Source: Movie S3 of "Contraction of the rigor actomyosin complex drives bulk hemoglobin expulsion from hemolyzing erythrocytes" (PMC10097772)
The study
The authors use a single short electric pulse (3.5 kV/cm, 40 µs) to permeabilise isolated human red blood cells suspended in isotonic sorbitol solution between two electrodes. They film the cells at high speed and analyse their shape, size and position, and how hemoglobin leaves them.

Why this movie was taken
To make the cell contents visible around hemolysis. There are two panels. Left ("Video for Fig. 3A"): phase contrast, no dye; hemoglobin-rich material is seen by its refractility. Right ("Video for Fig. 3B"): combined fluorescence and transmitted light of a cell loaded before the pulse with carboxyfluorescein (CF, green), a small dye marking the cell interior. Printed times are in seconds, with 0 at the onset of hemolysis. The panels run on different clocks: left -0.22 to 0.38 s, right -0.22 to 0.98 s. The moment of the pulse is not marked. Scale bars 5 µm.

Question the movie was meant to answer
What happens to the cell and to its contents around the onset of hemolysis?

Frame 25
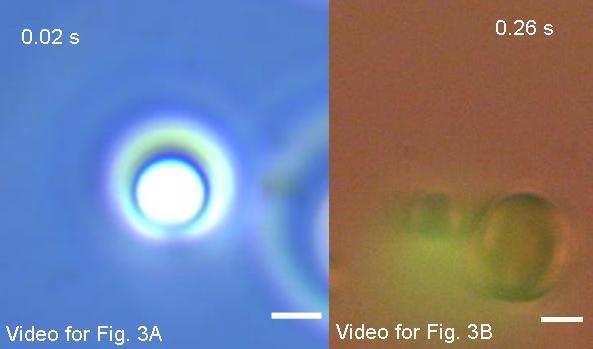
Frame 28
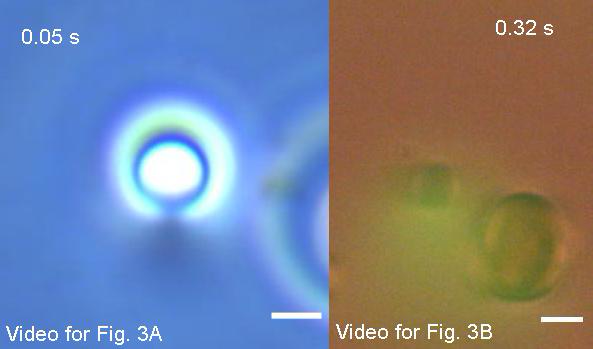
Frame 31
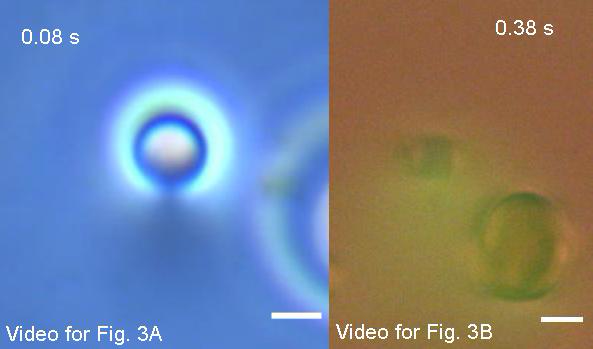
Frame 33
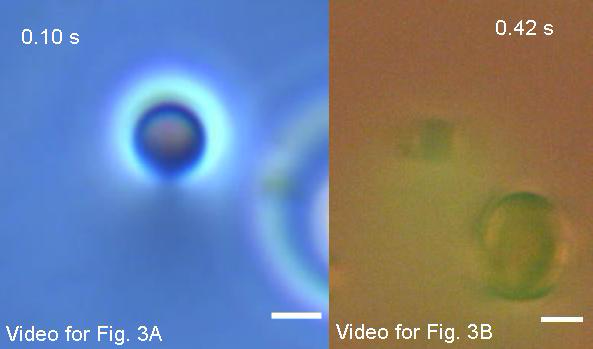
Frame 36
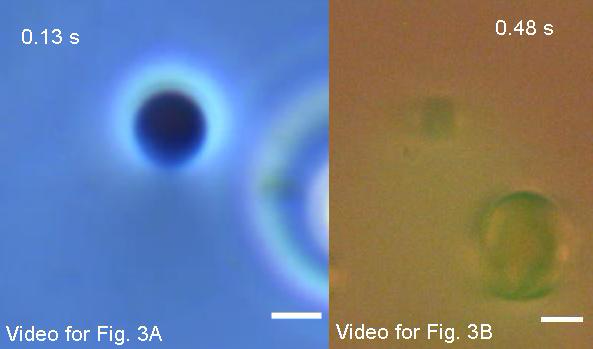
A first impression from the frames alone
The cells travel too far for a jet of their own contents. Frames: the roughly 7 µm phase-contrast ghost travels about 13 µm and the roughly 6 µm CF cell about 27 µm, both away from the plume, at near-constant size in the phase cell. Established: inertia is negligible at this scale. A force-free sphere taking in fluid evenly and expelling it at one pole moves at about Q/(4πR²), so expelling one whole cell volume moves it only about R/3, or 1.0-1.2 µm. Inference: the travel would need roughly 11 and 27 cell volumes of through-flow. Yet the phase cell is still strongly dark at 0.16 s, after more than half its path. This undercuts the simple recoil reading in my notes. Other candidates are bulk or electrothermal flow, or phoresis in the cell's own gradient. The cell leaks salt into nearly salt-free sorbitol, and if the ions leaving have faster cations than anions, a negatively charged cell should move away from the leak.

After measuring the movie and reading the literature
Bursting red cells outrun their own jets
Eight of eight bursting red blood cells that could be followed without drugs ran 6 to 28 micrometres, although squirting out their own contents should push a cell of this size less than one micrometre in water; what really drives them was not tested.

When a permeabilised red cell bursts, it dashes away from the cloud it releases. The cause was not tested in these movies; what can be tested is whether its own contents could push it so far.

The dash is real. In S3 the phase-contrast cell ran 13.4 µm at up to 74 µm/s and the dye-loaded cell 28 µm at up to 66 µm/s. In S2, six of six hemolysing cells ran about 6-22 µm. So eight of eight untreated cells ran at least 6 µm.

At this scale water is effectively syrup, and a sphere that shrinks by squirting through one pole moves no farther than the radius it loses: 0.78 µm with the paper's radii. Pumping fluid through could carry it farther, but 13.4 µm needs about twelve cell volumes, leaving one part in two thousand of the hemoglobin after 8 µm. In the one cell where this can be read, the core was darkest at 9.8 µm and cleared afterwards. The reader's evidence needs a correction: the cell began contrast-reversed, so dark means perhaps 10-40% left under an assumed optical model.

The authors give the jet inertia: a 3.1 nm hole, 35 kPa, Bernoulli. I estimate about 8 m/s at a Reynolds number near 0.01, where Bernoulli fails. Their Fig. S5 shows nm/s for viscous outflow, and their best inviscid curve stops near 9.6 µm while the data reach about 16. The conflict is in the paper, read the other way.

Bulk flow is unlikely. In S2 cells run in different directions, even within one panel, and a neighbour barely moved. The unlysed cell in S3 shifted about 0.5 µm. Against this, all movers in S3 go upward, neighbours stir at onset, and S1 shows a shared drift after the pulse.

The jet keeps some support: plume and motion coincide, and blebbistatin shortens runs, which a self-made chemical gradient does not predict. That alternative could reach tens of µm/s in low salt, but no gradient, charge or flow was measured.

The ATP control does not settle it. Nine of ten ATP cells in S4 show almost no Brownian motion before lysis, as if stuck, while blebbistatin cells diffuse.

Decisive tests: tracer beads, matched salt, altered surface charge, raised viscosity, and ATP cells shown to be free.

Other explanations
R1 Cytosol jet as sole driver (paper): about 10%. For: timing and opposite direction of plume; shorter runs with blebbistatin; Fig. S5 inviscid curve follows the data for about 0.35 s. Against: points 1-4 above.

R2 Bulk or electrothermal flow: about 3%. Against: in S2, cells run in different directions, two of them up and down-left in the same panel at overlapping times; a non-lysing neighbour moved about 1 µm while another ran about 11 µm; unlysed cell in S3 shifted about 0.5 µm (may be stuck); S1 nearest-neighbour residuals -0.16 to 0.03. For: all movers in S3 go up; S1 has a shared drift of 13 µm/s in the first 0.2 s and 2-6 µm/s later; S3 neighbours stir at onset.

R3 Lingering action of the pulse (electrophoresis, electro-osmosis): about 2%. The pulse lasts 40 µs; runs start at each cell's own lysis, at different times.

R4 Drift, splicing, scale error: under 1%.

R5 Gliding by interfacial flow along the glass: counted within phoresis; not separable here.

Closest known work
PMC10097772 (opened; the only paper opened). Same: movie, distances, plume, and a viscous calculation that fails. Differs: it keeps an inertial jet driven by myosin. Left as new: the contraction bound set against counted runs, the retained-hemoglobin argument against through-flow, and the stuck-looking ATP cells.
Not opened, abstracts only: PMC5540238 (synthetic vesicles driven by enzymatic conversion of glucose); PMC10416570 (liposomes in imposed salt gradients); PMC7880915 (low-Reynolds surfactant-release boats).
Cited in the source, not opened: Marsden 1981/1995, Zade-Oppen 1998, Baumann 1999 (jets or motion of lysing or fused red cells).
From memory, not verified: Spagnolie and Lauga, 'Jet propulsion without inertia' (2010), which gives the general limit. Ten searches found no critique or phoretic account; they cover only openly licensed titles and abstracts.

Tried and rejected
Phase correlation of the big cell and debris gave near-zero shifts and one outlier, apparently locked on fixed noise; edges used instead. First S1 tracker kept 2 tracks; the second still loses fading cells, so S1 is not counted. First S2 tracker merged cells; redone per panel and checked by eye.
ATP as a negative control: not informative in S4. After the pulse and before lysis, 10 ATP cells have flat mean-square displacement (0.0021 µm² at 20 ms, 0.0030 at 400 ms); 11 blebbistatin cells rise from 0.0068 to 0.072; about 0.04 at 400 ms is expected for a sphere near a wall (scaled). 9 of 10 ATP cells shifted 0.10 µm or less. They look stuck, so stillness at lysis cannot separate no thrust from adhesion. One movie; adhesion itself not tested; the ATP cells' own shifts across lysis (0.25-1.6 µm) include centroid jumps as contrast reverses.

